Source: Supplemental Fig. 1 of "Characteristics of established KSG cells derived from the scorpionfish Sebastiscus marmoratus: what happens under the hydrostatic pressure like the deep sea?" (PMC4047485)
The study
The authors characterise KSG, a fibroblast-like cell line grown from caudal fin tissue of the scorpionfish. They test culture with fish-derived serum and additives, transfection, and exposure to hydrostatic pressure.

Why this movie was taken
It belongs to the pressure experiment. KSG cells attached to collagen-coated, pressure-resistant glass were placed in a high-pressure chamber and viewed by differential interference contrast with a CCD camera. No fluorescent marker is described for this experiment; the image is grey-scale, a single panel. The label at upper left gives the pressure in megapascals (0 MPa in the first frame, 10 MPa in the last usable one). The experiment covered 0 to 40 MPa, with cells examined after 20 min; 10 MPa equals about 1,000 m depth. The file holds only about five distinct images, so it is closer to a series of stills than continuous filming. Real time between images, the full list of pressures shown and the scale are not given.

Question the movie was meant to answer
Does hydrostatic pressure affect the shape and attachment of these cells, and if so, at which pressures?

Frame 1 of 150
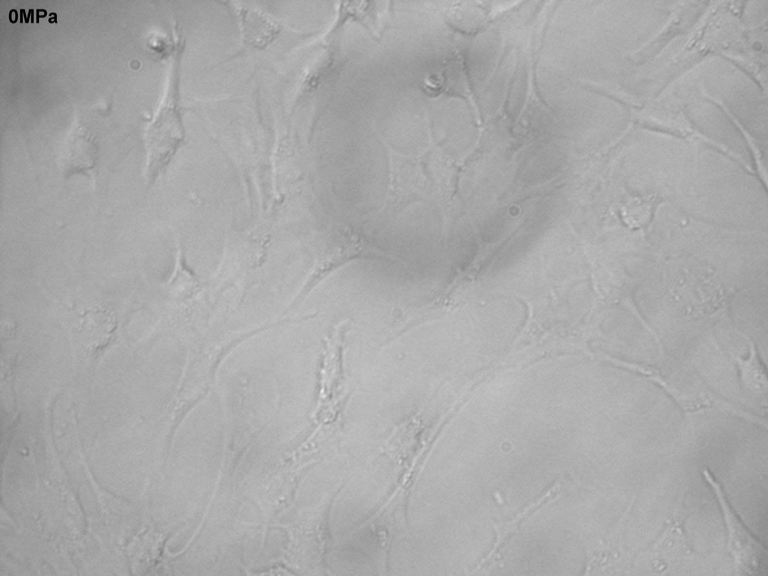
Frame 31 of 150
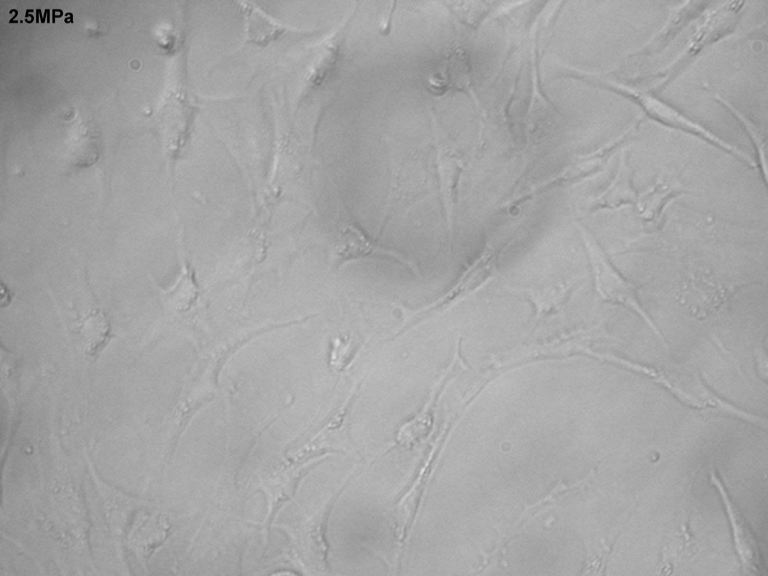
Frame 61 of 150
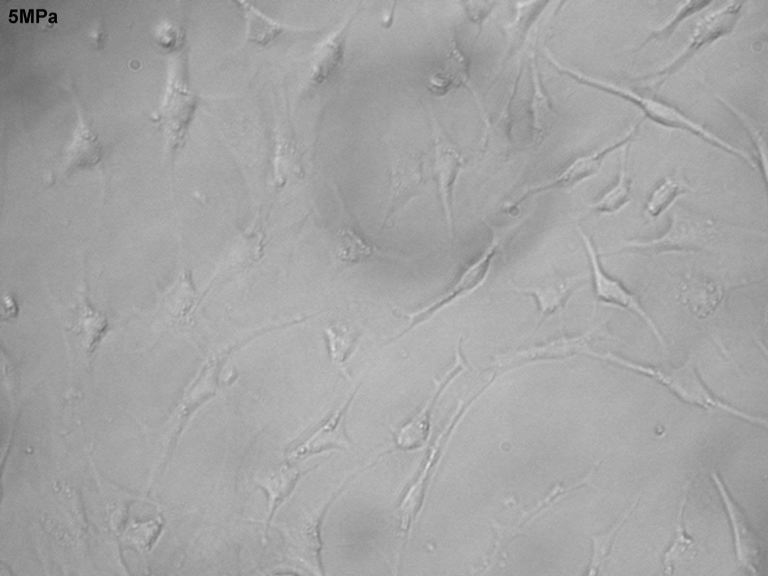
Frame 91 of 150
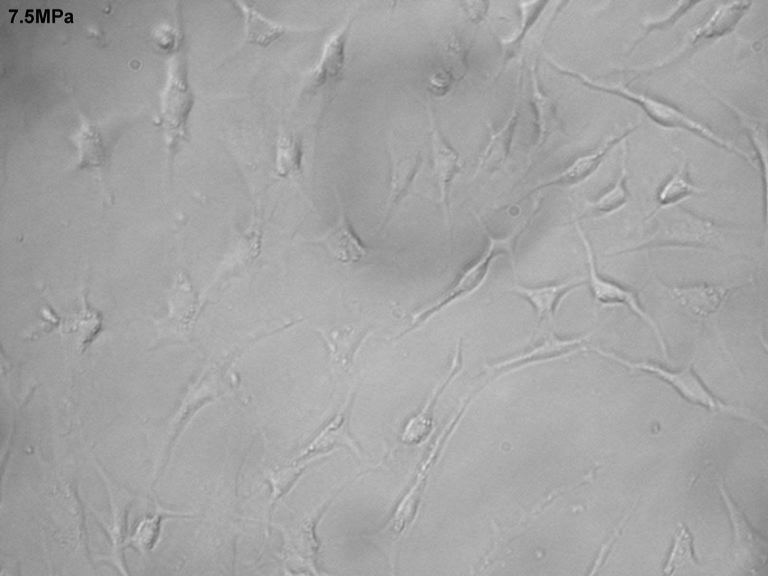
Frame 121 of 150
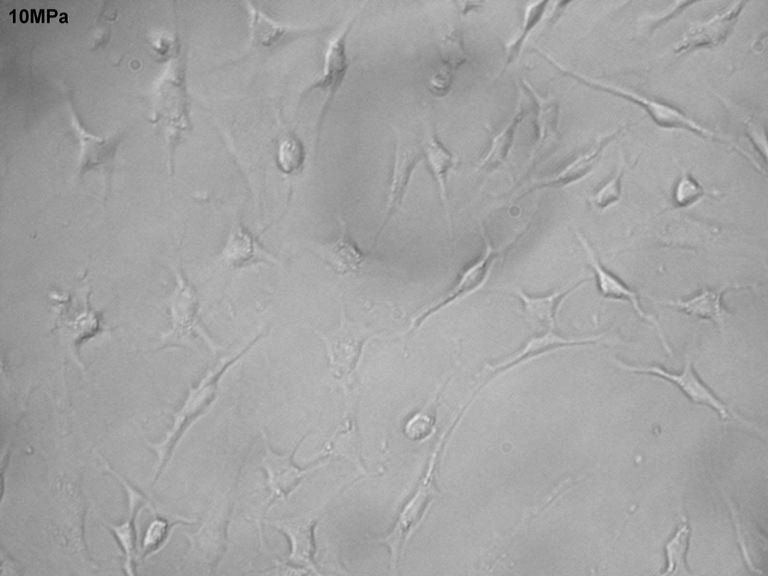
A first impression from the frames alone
Cells draw in stepwise between fixed tips at only 2.5 to 10 MPa. Seen: thin margins retract at every step. Bodies thicken and edges curve inward, while many tips and long processes keep their places; the upper-right spindle's body hardly shifts from 2.5 to 10 MPa. Known: strong retraction in attached mouse fibroblasts was reported at much higher pressure (60 MPa, cited in the notes). Inference: the cells contract while their end adhesions survive, rather than losing actin and microtubules wholesale. Either these shallow-water fish cells respond at unusually low pressure, or the chamber itself stresses them (temperature, oxygen, pH, medium). Pressure and elapsed time rise together, so this is not yet a dose response.

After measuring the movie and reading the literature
Fish cells draw in as pressure label rises
In five still images of one field labelled 0 to 10 MPa, three of four outlined scorpionfish fin cells lost about half or more of their outlined area while four of six followed tips stayed put, but with no unpressurised time control, and a labelling conflict between movie and figure, this cannot be assigned to pressure.

The test that matters most cannot be run: there is no series held at 0 MPa for the same time, no decompression, no second field and no inhibitor. What follows is therefore about shape, not cause.

The movie is five stills of one field. Between the images labelled 2.5 and 10 MPa, three of four hand-outlined cells lose 52 to 72% of their outlined area; only two of these have strictly like-for-like outlines. The fourth ends 10% smaller, within error, after first growing by 25%. Losses from 5 to 7.5 MPa are at or within error and most margins at 0 MPa cannot be traced, so net shrinkage is supported but shrinkage at every step is not. An automatic texture area went the other way, because thin margins are nearly invisible in this optics. Focus and drift do not explain the change: stuck debris keeps its contrast and shifts between images are at most a few pixels.

Four of six tips followed from 5 to 10 MPa stay within about 10 px. Two let go: one cell loses a long connection and another withdraws its upper tip and straightens. Two ends reach outward at one step. Concave edges and the straightening look like tension, and HeLa cells losing part of their adhesion retract in a similar way through actin and ROCK. Active contraction and elastic recoil cannot be told apart here.

The authors describe 'protrusions' at 5 MPa and rounding at 10 MPa. In the traced spindles the processes lie where wider margins or strands were before, so they are better read as tails. I could not find the authors' 5 MPa panel in this field, so it is untested.

One check weakens the pressure reading. The Fig. 4A panel labelled 0 MPa looks like the image the movie labels 2.5 MPa, down to a dark bar touching the dust ring, and unlike the movie's 0 MPa image. The 10 MPa labels agree. If the figure is right, the first change preceded pressurisation; if the movie is right, the published zero reference was already pressurised. The match is by eye.

Retraction in the traced cells is likely (0.9). Pressure as its main cause is below even odds (0.45), barely ahead of time or chamber stress (0.4). What is new beyond the source paper is the retraction reading in these few cells and the label conflict. The same chamber at 0 MPa for the same time, then one step to 10 MPa and release, would decide it.

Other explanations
1. Chamber or time stress (temperature, oxygen, pH, medium, recent assembly). For: pressure label and image order rise together; no time control is described; the Fig. 4A '0 MPa' panel appears to be the movie's '2.5 MPa' image, so if the figure label is right the first change came before pressurisation. Against: text and Fig. 4A report stronger damage at 20-40 MPa, but time may rise there too. About 0.4.
2. Refocusing or optics. Against: edges move tens of pixels, debris contrast is steady. For: faint 0 MPa margins make part of the first step unmeasurable, and contrast rises throughout. Below 0.1 for the whole effect.
3. Protrusion growth, the authors' wording at 5 MPa. For: two ends reached outward at one step. Against: in the traced spindles the process lies where a wider margin or strand was before. The authors' 5 MPa panel was not found in this movie by eye, so it is untested. About 0.15 as main process.
4. Loss of actin or microtubules. Long processes argue against full collapse; partial microtubule loss, which can raise contractility through GEF-H1/RhoA (abstracts only), would fit. Untested.
5. Migration or mitotic rounding of single cells. Could explain the rounded cells; less likely for three traced cells shrinking together. About 0.05.

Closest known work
Nearest: PMC4047485 (opened), the source: same cells and images, reports shape change at 5 and 10 MPa as protrusion then rounding. Left as new: the retraction reading, with area loss in 3 of 4 cells and 4 of 6 tips held, and the label conflict.
PMC10165398 (opened): HeLa rounding after partial de-adhesion leaves retraction fibres, needs actin and ROCK; fibre tips stay in mitosis but slip with Accutase. Same kind of shape change, different trigger, no pressure.
PMC3224831 (opened): trabecular meshwork cells at 60 mmHg, no evident shape change though cytoskeleton and focal adhesion reported disrupted; far lower pressure, with control.
PMC5968573 (opened): states that high pressure disrupts actin, microtubules and myosins in mammalian cells; no cell imaging.
PMC8698847 (opened): review; 10 MPa or more is generally adverse for organisms of land and shallow sea.
PMC4307289 (opened): chondrocyte gene expression changes at 5 MPa; no shape in passages read.
PMC5558982 (opened): 25 MPa on ATDC5 cells with a sealed unpressurised control; expression and cell number.
PMC4661795 (abstract only): cyclic 1-5 MPa for 3 h did not change normal chondrocyte morphology, a result that speaks against a general low-pressure effect.
The 60 MPa mouse fibroblast report in the lead was not found and not checked.

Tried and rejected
Automatic texture area as spread area: it RISES (0.104 to 0.195 of the field), opposite to shrinkage, because thin margins are nearly invisible in DIC; rejected as a measure, so no automatic measurement supports the area loss. Template tracking of dots: failed on moving particles. Tracing at 0 MPa: possible in one of four cells. Dust ring at (513,211) as control: contaminated by a cell at 2.5 and 5 MPa (23/45/55/25/27), so the ring at (135,63) and debris were used. Script comparison with Fig. 4A: file not reachable. Searches for low-pressure retraction of fish cells returned only the source paper as directly relevant.

